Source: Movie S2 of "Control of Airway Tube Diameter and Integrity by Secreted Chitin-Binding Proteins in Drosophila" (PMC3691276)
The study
The authors study two secreted proteins with chitin-binding domains, Obst-A and Gasp, in the airways (tracheal tubes) of Drosophila embryos. They use mutants and overexpression to ask what these proteins do in the tubes.

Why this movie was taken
It is part of the overexpression test. An otherwise wild-type embryo at late stage 16 expresses Gasp-GFP together with Obst-A in the trachea, driven by btl-GAL4. Gasp-GFP is secreted and labels the tracheal lumen, so the white signal in this greyscale movie reports luminal Gasp-GFP; no separate label for Obst-A is described. The view is of the dorsal trunk (DT), the main airway tube. A companion movie shows Gasp-GFP alone. Single panel, wide-field live imaging with a 20x objective, made from Z-stack projections; one image every 10 min for 90 min (clock printed in the frames, 0 to 90 min). No scale bar is visible.

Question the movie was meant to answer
What happens to the shape of the airway tube and to its luminal GFP signal over time when both proteins are overexpressed?

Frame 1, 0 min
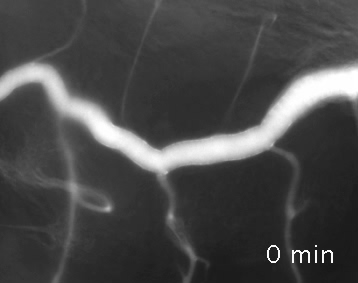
The tracheal dorsal trunk is an epithelial tube one cell layer thick, whose apical surfaces face a shared lumen that will later carry air. In work on other embryos, tracheal cells secrete chitin and chitin-binding proteins into this lumen, where a transient matrix coordinates tube expansion and restrains elongation while a chitinous cuticle forms at the apical surface. In stage 17 the cells endocytose the luminal material, then clear the liquid and fill the tube with gas. Here btl-GAL4 makes the tracheal cells overproduce Gasp-GFP and Obst-A, testing whether extra chitin-binding protein alters tube shape or the fate of the luminal content. Only Gasp is visible, so Obst-A's behaviour must be inferred.

At late stage 16 the cells have already secreted abundant Gasp-GFP, which fills the trunk lumen without a gap, so clearance is not yet evident. Thinner branches carry a weaker signal, as expected of narrower lumens; those joining the trunk at its bends are probably transverse connectives, and the finer ones opposite are probably dorsal branches. The trunk is wide and already winding, with a sharp kink at one branch junction. That could mean excess length, but body-wall movement could also bend it, and one frame cannot separate these. The near-saturated signal hides any fine matrix structure.

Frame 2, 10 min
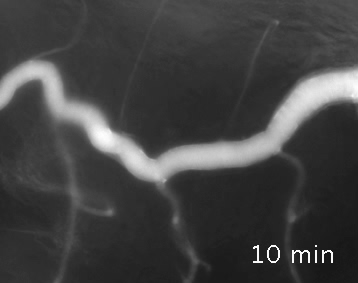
The dorsal trunk is becoming more tortuous while its lumen remains filled. The segment between the first two transverse connectives now takes a tighter S-shaped course, and the kink at the middle junction is deeper. The next segment stays fairly straight, yet its two junctions lie slightly farther apart, so the tube itself has probably lengthened there. The trunk's width changes little, which suggests that any growth is mainly axial. Excess apical surface or matrix within a body wall of fixed length would make the tube buckle like this, but muscle twitching or a tilt of the embryo could mimic it over a single interval.

Gasp-GFP is dimmer along most of the trunk and in several branches, without gaps. Early uptake by the tracheal cells is possible, but bleaching or a focus shift would also give such a broad drop. The one brighter patch, on a tight bend, is probably tube curving in depth and overlapping in projection, not local secretion.

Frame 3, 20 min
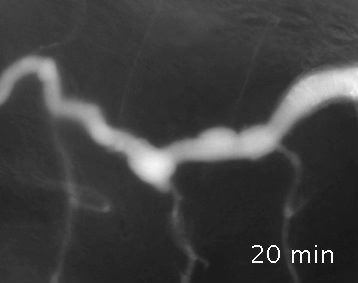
The dorsal trunk is losing its even calibre: its lumen now swells in some places and narrows in others. At the middle transverse-connective junction it forms a wide sac, and the next segment, a smooth cylinder 10 min ago, carries two bulges split by a cleft, with a narrower neck beside the sac. The apical matrix and wall may be yielding unevenly, so that pressure or squeezing moves luminal content from neck to bulge. Alternatively, an overlong tube is folding in depth and overlapping itself in projection; the sharp cleft fits that too. The previous note's mainly axial growth no longer suffices, and the segment's junctions have not moved farther apart.

Gasp-GFP still fills the trunk and is brightest in the sac, probably because more lumen lies along the line of sight, not because of local secretion. The thin branches fade further, but bleaching, defocus and uptake remain indistinguishable.

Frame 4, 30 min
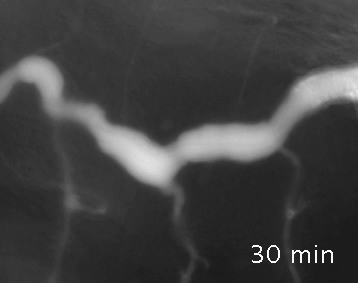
The trunk lumen is now wide along whole stretches rather than at isolated bulges. The sac at the middle transverse connective has spread back along its segment into a long, swollen tube, the two bulges beyond it have merged into one broad cylinder with no cleft, and the arch before the first connective has begun to swell too. Since the cleft vanished within 10 min, it was probably a transient fold, overlap or squeeze rather than a lasting defect in the wall. Short necks remain beside the middle junction and near the first one, so defocus alone cannot explain the widening.

Gasp-GFP is less concentrated at the former sac, yet the summed signal of each swelling stretch rises by roughly a tenth, so these stretches are gaining luminal content as well as spreading it. The trunk just beyond the third junction slims only slightly but loses about a quarter of its brightness, so some content may have shifted from there; continued secretion, inflow from outside the view and true radial expansion through a compliant apical matrix could also contribute. The lumen stays continuous, with no sign of gas filling or completed clearance.

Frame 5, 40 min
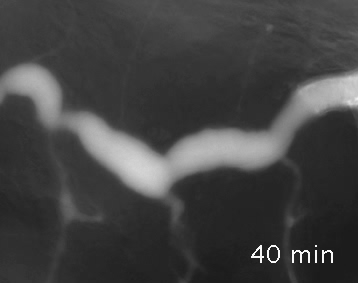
The dorsal trunk keeps dilating, and the swelling now runs along almost the whole segment between the first two transverse connectives. Lumen that was slim 10 min ago has filled out nearly to the first junction, leaving only a short, dim neck there, and the arch on the other side of that neck has widened as well. Beside the middle junction the previous neck has mostly opened into a broad tube with a sharp notch on its inner bend, so it was not a fixed constriction. The first neck may be a stiffer stretch of wall or a turn in depth.

The next segment arches more, which fits a wall with excess surface bending between its anchored junctions. No visible stretch narrows enough to account for the widening, which favours true expansion through a compliant matrix over simple fluid shifting, although fluid could come from outside the view. Gasp-GFP still fills the trunk. It is slightly dimmer per area beyond the middle junction, but its summed signal does not fall there and rises in the arch and in the segment before that junction, so dilution in a widening lumen fits better than net uptake, and secretion or inflow probably still adds protein.

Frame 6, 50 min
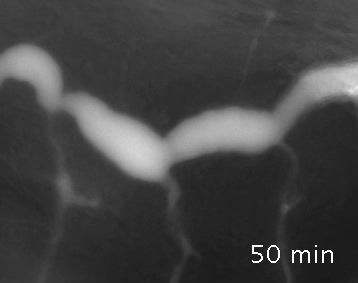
The dorsal trunk is still dilating, mainly radially, and all three swollen stretches take part. The segments on either side of the middle transverse connective have each widened by roughly a tenth within 10 min, as has the arch before the first connective. The three junctions keep their spacing, so the tube is expanding its diameter without measurable lengthening. The dim neck at the first junction has shortened to a narrow cleft as the lumen beside it filled out, but the cleft itself keeps about the calibre the tube had at the start. A stiffer or better-held ring of wall at the junction would do this, although a turn in depth still fits.

Wall between the branch points probably yields to luminal pressure more than wall at the junctions, where branches may anchor the tube or the cells may differ; this would explain the bulging segments. The trunk and branches shift together, so embryo movement explains their displacement but not the selective widening. Gasp-GFP still fills the lumen, with little further dimming in the swollen stretches, so the cells are expanding the tube without evident luminal clearance or gas filling.

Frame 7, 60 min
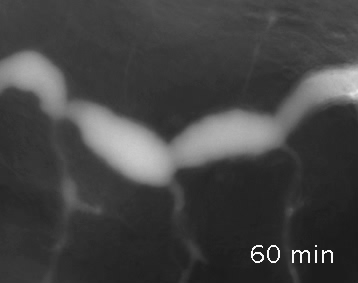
The dorsal trunk still seems to be dilating, but much more slowly, and its swellings now look like a string of sausages pinched at the branch points. The segments on either side of the middle transverse connective gain only about a twentieth in width, spread along their length, and the arch before the first connective widens a little too. The end at the third junction keeps its taper. The connectives stay about equally spaced, so there is still no clear axial growth. Much of the displacement is shared by trunk and branches and is probably embryo movement.

The narrow junctions again suggest local restraint, perhaps by the branches or by the fusion cells known to join neighbouring trunk segments, though neither cell type nor wall is marked here. The slowdown could mean that wall tension is approaching balance with luminal pressure, but one interval cannot show a plateau.

Gasp-GFP is slightly dimmer in the swollen segments yet fills them evenly, and its summed signal there hardly changes. Dilution, perhaps with some bleaching, could explain this; substantial clearance and gas filling are still not evident.

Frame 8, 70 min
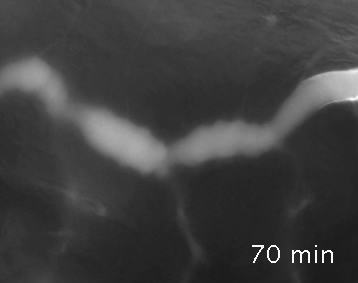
The dorsal trunk stops dilating and partly deflates. The two swollen segments on either side of the middle transverse connective lose about a fifth of their width, the arch before the first connective narrows too, and their smooth outlines have become scalloped, as if an overstretched wall were crumpling while luminal volume falls. The 60 min slowdown was therefore not a stable plateau. The junctions keep nearly the same spacing, so axial shortening is not the cause.

Gasp-GFP leaves with the volume: its summed signal in the deflating stretches drops by roughly a third, about as much as their estimated volume, while the stretch beyond the third junction keeps nearly all of its signal, so bleaching is not the cause. Removing liquid alone would have concentrated the protein, so bulk loss by leakage, or drainage into stretches outside the view, fits better, and body-wall contraction could help squeeze the tube. Rapid uptake of protein together with liquid is not excluded. Focus has shifted, blurring several connectives and sharpening the stretch beyond the third junction, but defocus should smooth the outline, so the crumpling is probably real. That farther stretch has bright edges that could be apical matrix or refraction; gas filling is not established.

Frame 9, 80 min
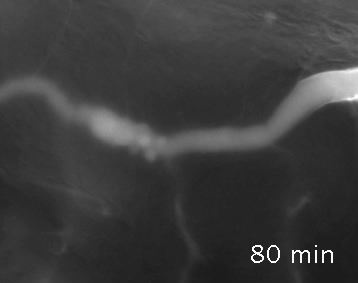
The overexpanded dorsal trunk is collapsing fast but unevenly. The segment between the middle and third transverse connectives has shrunk by about a third to a slim, almost even cylinder, close to its calibre at the start, and the stretch before the first connective has also narrowed. Only a short swelling survives between them. The visible junctions keep nearly the same spacing, so the tube is losing diameter, not length. This strengthens the earlier reading of falling luminal volume. The scalloped wall in the slimmed segment has smoothed out, so that crumpling was transient.

Next to the middle connective, the remaining swelling breaks up into small rounded lobes. These could be buckled wall, clumped luminal matrix, or Gasp-GFP that has leaked or entered cells; no wall marker separates them.

Gasp-GFP dims only about as much as the thinner lumen predicts, so its concentration hardly changes while nearly half of the slimmed segment's content goes. Protein and fluid thus leave together, as in leakage or drainage; removal of liquid alone would have left a brighter, concentrated core. The stretch beyond the third connective stays wide and bright without visibly swelling, so it is not an obvious sink for the lost fluid. Drainage out of view remains possible, and gas filling is not evident.

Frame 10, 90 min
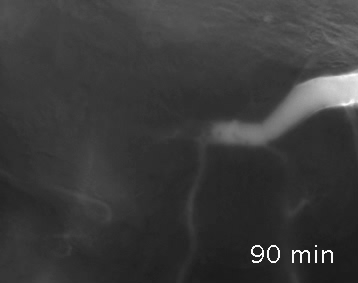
The dorsal trunk loses its continuous, Gasp-GFP-filled lumen, probably because the tube gives way near the middle transverse connective. Within 10 min, the swelling and the stretch before it vanish, and the remaining lumen ends bluntly beside this connective, with only a faint strand beyond.

The trunk end of the connective is pulled toward the third junction while its distal part moves much less, and the segment between them shortens by about 40% without widening. Such recoil fits release of axial tension in a torn or detached tube, and since the calibre is unchanged, the shortened piece must have lost or passed on part of its content. The lobes at 80 min may have been early failure of the wall or matrix there. The stretch beyond the third junction is slightly brighter, so bleaching cannot explain the loss; it may have received a little displaced content, though sharper focus could also brighten it.

Normal protein clearance or gas filling would not readily cause this shortening. Still, no wall marker shows a tear, no clear pool of leaked Gasp-GFP appears, and contraction or a dive out of focus remains possible.

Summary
The Drosophila dorsal trunk is an epithelial tube. In other work, a secreted chitin-rich luminal matrix and apical extracellular matrix set its diameter and length, before the cells clear the lumen and fill it with gas (PMC10564452). Here tracheal cells overexpress Obst-A and Gasp-GFP, of which only Gasp is visible. At 0 min, Gasp-GFP filled a wide, winding, continuous lumen. By 10 min the tube was more tortuous, and at 20 min its calibre became uneven, with a sac and transient bulges. From 30 to 60 min the stretches between branch points dilated, reaching about twice their starting width before the middle connective and about 1.6 times beyond it, while their junctions stayed about equally spaced, so growth was mainly radial. The wall or its matrix probably yielded to luminal pressure. Expansion slowed at 60 min, then reversed: the segments deflated and looked scalloped at 70 min and collapsed unevenly at 80 min. At 90 min the trunk signal ended bluntly near the middle connective and the neighbouring segment had shortened by about 40%, probably because the tube failed there. The stretch beyond the third connective stayed filled throughout.

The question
With both proteins overexpressed, the airway dilates irregularly, deflates, and loses much of its visible lumen within 90 min. The shape change is clear: compare 0, 20 and 50 min for dilation, then 70, 80 and 90 min for collapse. In the companion embryo with Gasp-GFP alone, the trunk widens smoothly by only about 20 to 30% and stays even, continuous and filled to 90 min, so neither the label nor Gasp overexpression alone has to produce the swelling and collapse. The fate of Gasp-GFP is only partly answered. Its summed signal in the swelling stretches rises between 20 and 50 min, then falls by roughly a third at 70 min and again at 80 min, in step with the lost volume, before vanishing from most of the trunk at 90 min. Loss of protein and fluid together favours rupture or drainage over removal of liquid alone. However, no leaked pool or torn wall is seen, focus shifts, and one embryo of each kind, without Obst-A alone, cannot prove that Obst-A is the cause. Overall: partly.

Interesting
1. Swelling stops at branch points (40–60 min); the neck at the first junction keeps about its starting calibre. Junctions, or the fusion cells linking trunk segments, may stiffen the tube; fusion cells are known to carry the first and strongest actin rings (PMC4764556). The pattern is clear, the cause a guess. Test: label fusion cells, actin and chitin, and map local diameter in embryos with fusion-cell or branching defects.

2. Deflation precedes the break, and the surviving segment shortens without thickening (70–90 min). Failing matrix may leak before the tube releases stored axial tension. Moderately sure of the shortening, less of rupture. Test: image membrane and junction markers with a luminal dextran in 3D at shorter intervals, and sever control trunks by laser to measure recoil.

3. The stretch beyond the third connective resists dilation and collapse. Its faint cross-striations at 20 min could be taenidial folds, which become detectable by late stage 16 in other embryos (PMC4764556), suggesting a stiffer or more mature cuticle, though sharper focus there may explain them. Confidence is low. Test: stain chitin, measure transgene level along the trunk, and examine the cuticle by electron microscopy.

